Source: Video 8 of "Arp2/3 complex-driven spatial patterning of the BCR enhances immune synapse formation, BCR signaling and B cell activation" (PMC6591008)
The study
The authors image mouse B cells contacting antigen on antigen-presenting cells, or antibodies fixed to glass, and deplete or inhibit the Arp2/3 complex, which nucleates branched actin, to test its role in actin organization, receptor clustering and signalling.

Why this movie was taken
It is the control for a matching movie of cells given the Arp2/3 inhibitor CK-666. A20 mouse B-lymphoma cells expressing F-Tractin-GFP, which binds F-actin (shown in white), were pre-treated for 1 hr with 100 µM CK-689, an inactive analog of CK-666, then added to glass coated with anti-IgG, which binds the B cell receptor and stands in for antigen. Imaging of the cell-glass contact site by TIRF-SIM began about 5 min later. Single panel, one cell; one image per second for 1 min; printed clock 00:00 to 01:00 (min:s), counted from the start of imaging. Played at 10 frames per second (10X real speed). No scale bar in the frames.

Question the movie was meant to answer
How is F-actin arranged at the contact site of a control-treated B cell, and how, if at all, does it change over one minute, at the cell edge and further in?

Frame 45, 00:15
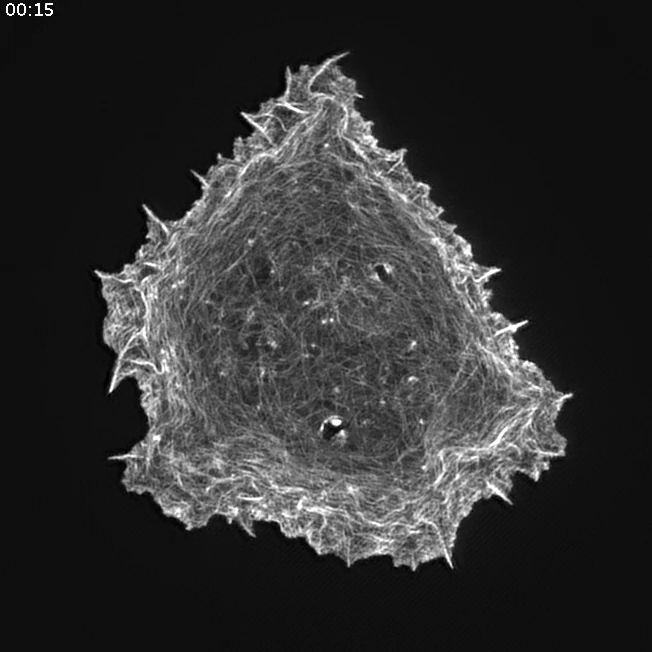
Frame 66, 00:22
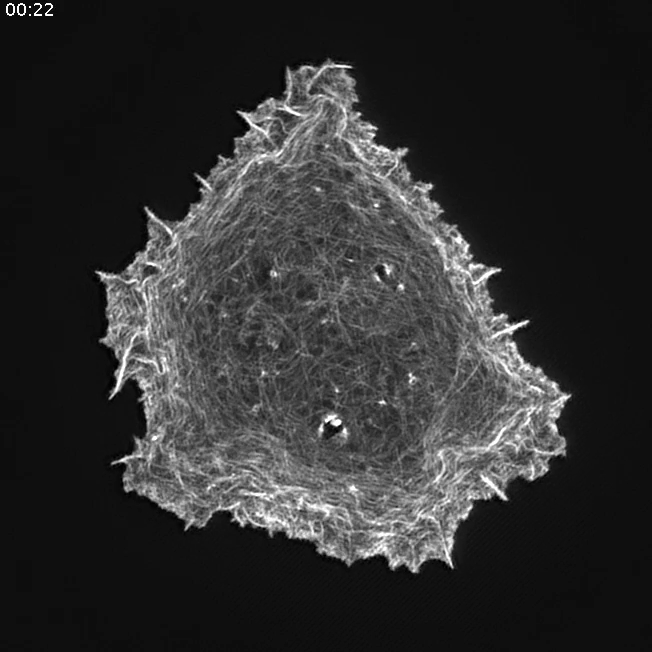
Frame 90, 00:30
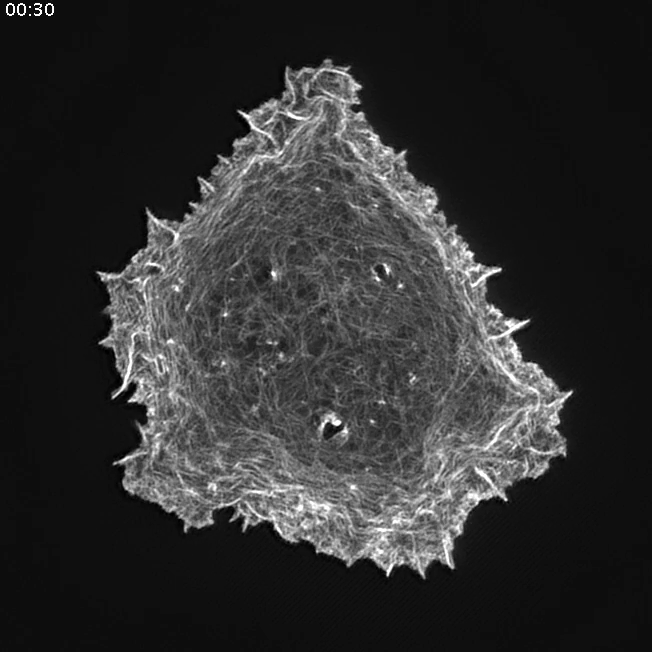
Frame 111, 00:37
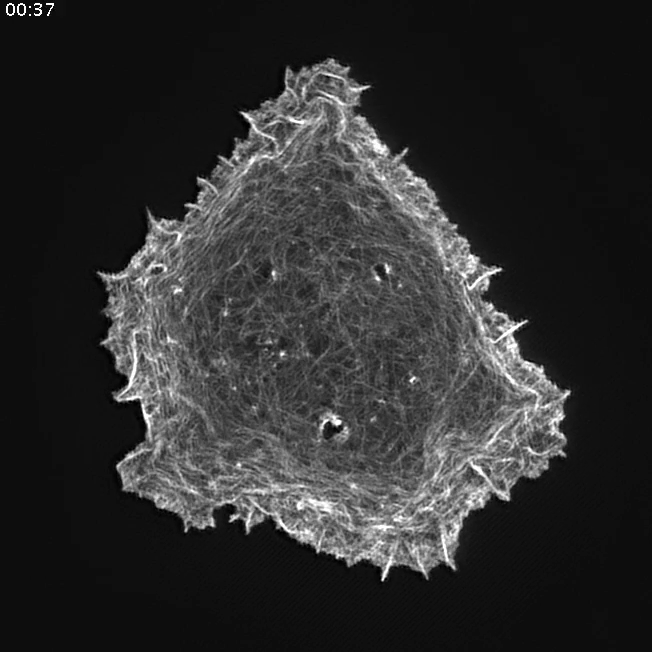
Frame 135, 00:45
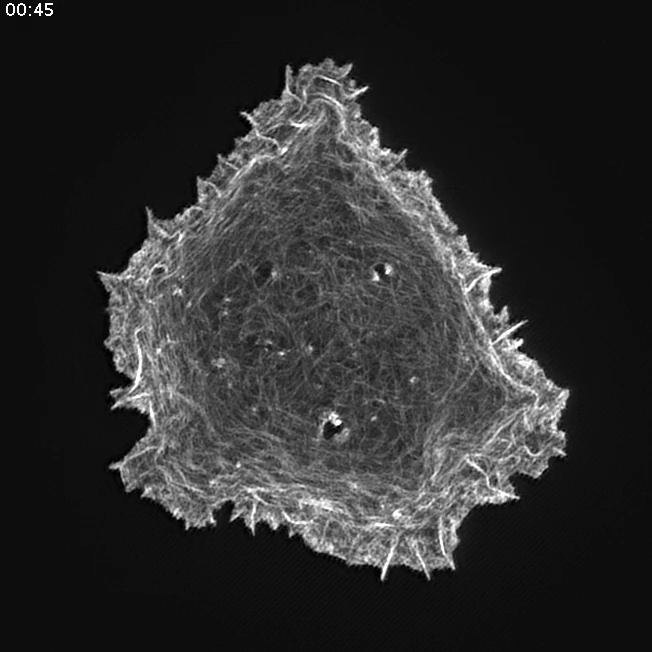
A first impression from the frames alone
A single edge spike may be traceable into the bright band at the rim-arc border. Seen: the notch spike (about 00:15) folds into a curved bundle by 00:19. A similarly shaped curved bundle is then left progressively further inside the edge at 00:30, 00:39 and 00:46, while meshwork and short spikes grow outside it. By 00:53-01:00 a bright curved bundle in the same sector forms part of the rim-arc border. Inference: if this is one object, a radial spike becomes a border bundle in about 45 s, and the summary's statement that no spike was followed into an arc may be too cautious at least for the outermost arc. Established: in B cells, formin-made filaments in edge spikes have been reported to run into arcs. Folding a whole spike sideways would be a different route from feeding filaments in from its base.

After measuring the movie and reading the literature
Two edge spikes fold into border bundles
In one B cell, two of about 14 prominent finger-like actin spikes swung sideways to lie along the cell edge, were covered by new actin, and moved inward with the surrounding actin to join end to end at the rim's inner border within about 40 seconds.

What cannot be tested comes first. This movie has one actin label, one cell and one minute. It cannot say whether the same filaments persist, whether myosin joins, or whether the bundles go on to become contractile arcs, because it ends when they reach the border.

Within those limits, the first reader saw something real but merged two spikes into one. In the 61 one-second images, spike A at the notch is blurred at 12-14 s, sharp at 15 s and flat along the edge by 20 s. New meshwork grows outside it as it slides inward. Spike B appears beside it at 22 s, stands radially at 24-25 s, swings over at 26-30 s, and lies flat at 31 s. The conspicuous bundle at 0:39 and 0:46 is B. At about 53-56 s the two meet end to end on the border.

The stated refutation, fading before the border, fails: kymograph lines are unbroken. Ridge strength stays well above the median control track, although two of five track positions do not beat the controls' 95th percentile. The decisive motion test compares each bundle with the meshwork at the same place before it arrived. B moved at about the earlier flow speed at every depth tested; A was equal or somewhat slower. Carriage by retrograde flow is sufficient, but pulling is not excluded. A comparison with columns beside B gave much slower flow; those columns are not at matched depth. What rotates the spikes sideways is untested.

Folding is a minority fate. Of about 14 prominent spikes counted by eye, two completed the path, one turned edge-parallel, one began to tilt, and about ten stayed radial or oblique. No other opened movie shows the whole path (0 of 3): Video 3 shows folding and engulfment without a resolvable fate, Video 2 has no clear border to score, and the CK-666 cell is nearly static.

The source paper describes spikes, arcs, inward flow and engulfed filopodia, but I found no conversion in the passages read. Fig 3E shows this cell, with its kymograph to the right of the event; Fig 3-figure supplement 1 shows fixed cells.

The principle is known. In migrating cells, lateral filopodia that acquire myosin II become arcs and others disappear. In B cells, spike filaments are contiguous with mDia1-dependent arcs. What is left as new is small: a time-resolved B-cell example of whole-spike folding and end-to-end joining, two events in one cell.

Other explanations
1. Folded spike fades and the border bundle assembles separately: about 5%. No gap in any 1 s image or kymograph.
2. A is a membrane ruffle or fold: about 15% for A, which is blurred at 12-14 s as if above the TIRF plane; about 3% for B, a sharp straight spike seen to rotate.
3. Continuous filament turnover inside a bundle that keeps its shape: about 35-45%, cannot be tested with an F-actin label.
4. Filaments fed from the spike base into arcs (published B-cell route): not exclusive; three lower-right spikes stay radial with bases against the band. It does not explain the rotation of A and B.
5. Active pulling by myosin rather than carriage: not excluded; no marker. Speeds equal to earlier flow at the same place do not require it.
6. Artefact (SIM patterning, drift, repeated frames): under 3%.

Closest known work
Nearest opened: PMC2910478 (Johnson et al. 2010; passages). Migrating cells: lateral filopodia move along the lamellipodium, merge, bind myosin II and 'frequently become actin arcs'; those without myosin II disappear in the transition zone. Same: sideways spike, merging, rearward transport, arc. Differs: migrating cells, minutes, myosin imaged. Its agreeing citation, Nemethova et al. 2008, is known here by title only; it was not accessible.
PMC9142150 (Wang et al. 2022; passages): B cells; spike filaments contiguous with mDia1-dependent arcs. Differs: whole-spike folding not described in the passages read; its videos not viewed.
PMC7296148 and PMC8553091: not opened, abstract openings only (bundle drift in retrograde flow; model producing arcs and microspikes).
Left as new: a 1 s time-resolved example in a B cell of whole spikes folding and joining end to end at the border, n = 2 events in one cell.

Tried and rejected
One-object reading (rejected). Drift, splicing, duplicates as cause. Flow beside the bundle at equal image height as the control: not depth-matched, replaced by same-place earlier flow. Column-tracked speed of B: inflated, corrected. Folding as the general fate of spikes: rejected, about 10 of 14 stay radial or oblique. Videos 2 and 3 as full replicates: not possible. Nemethova 2008 and Murugesan 2016 by guessed ids: not available.

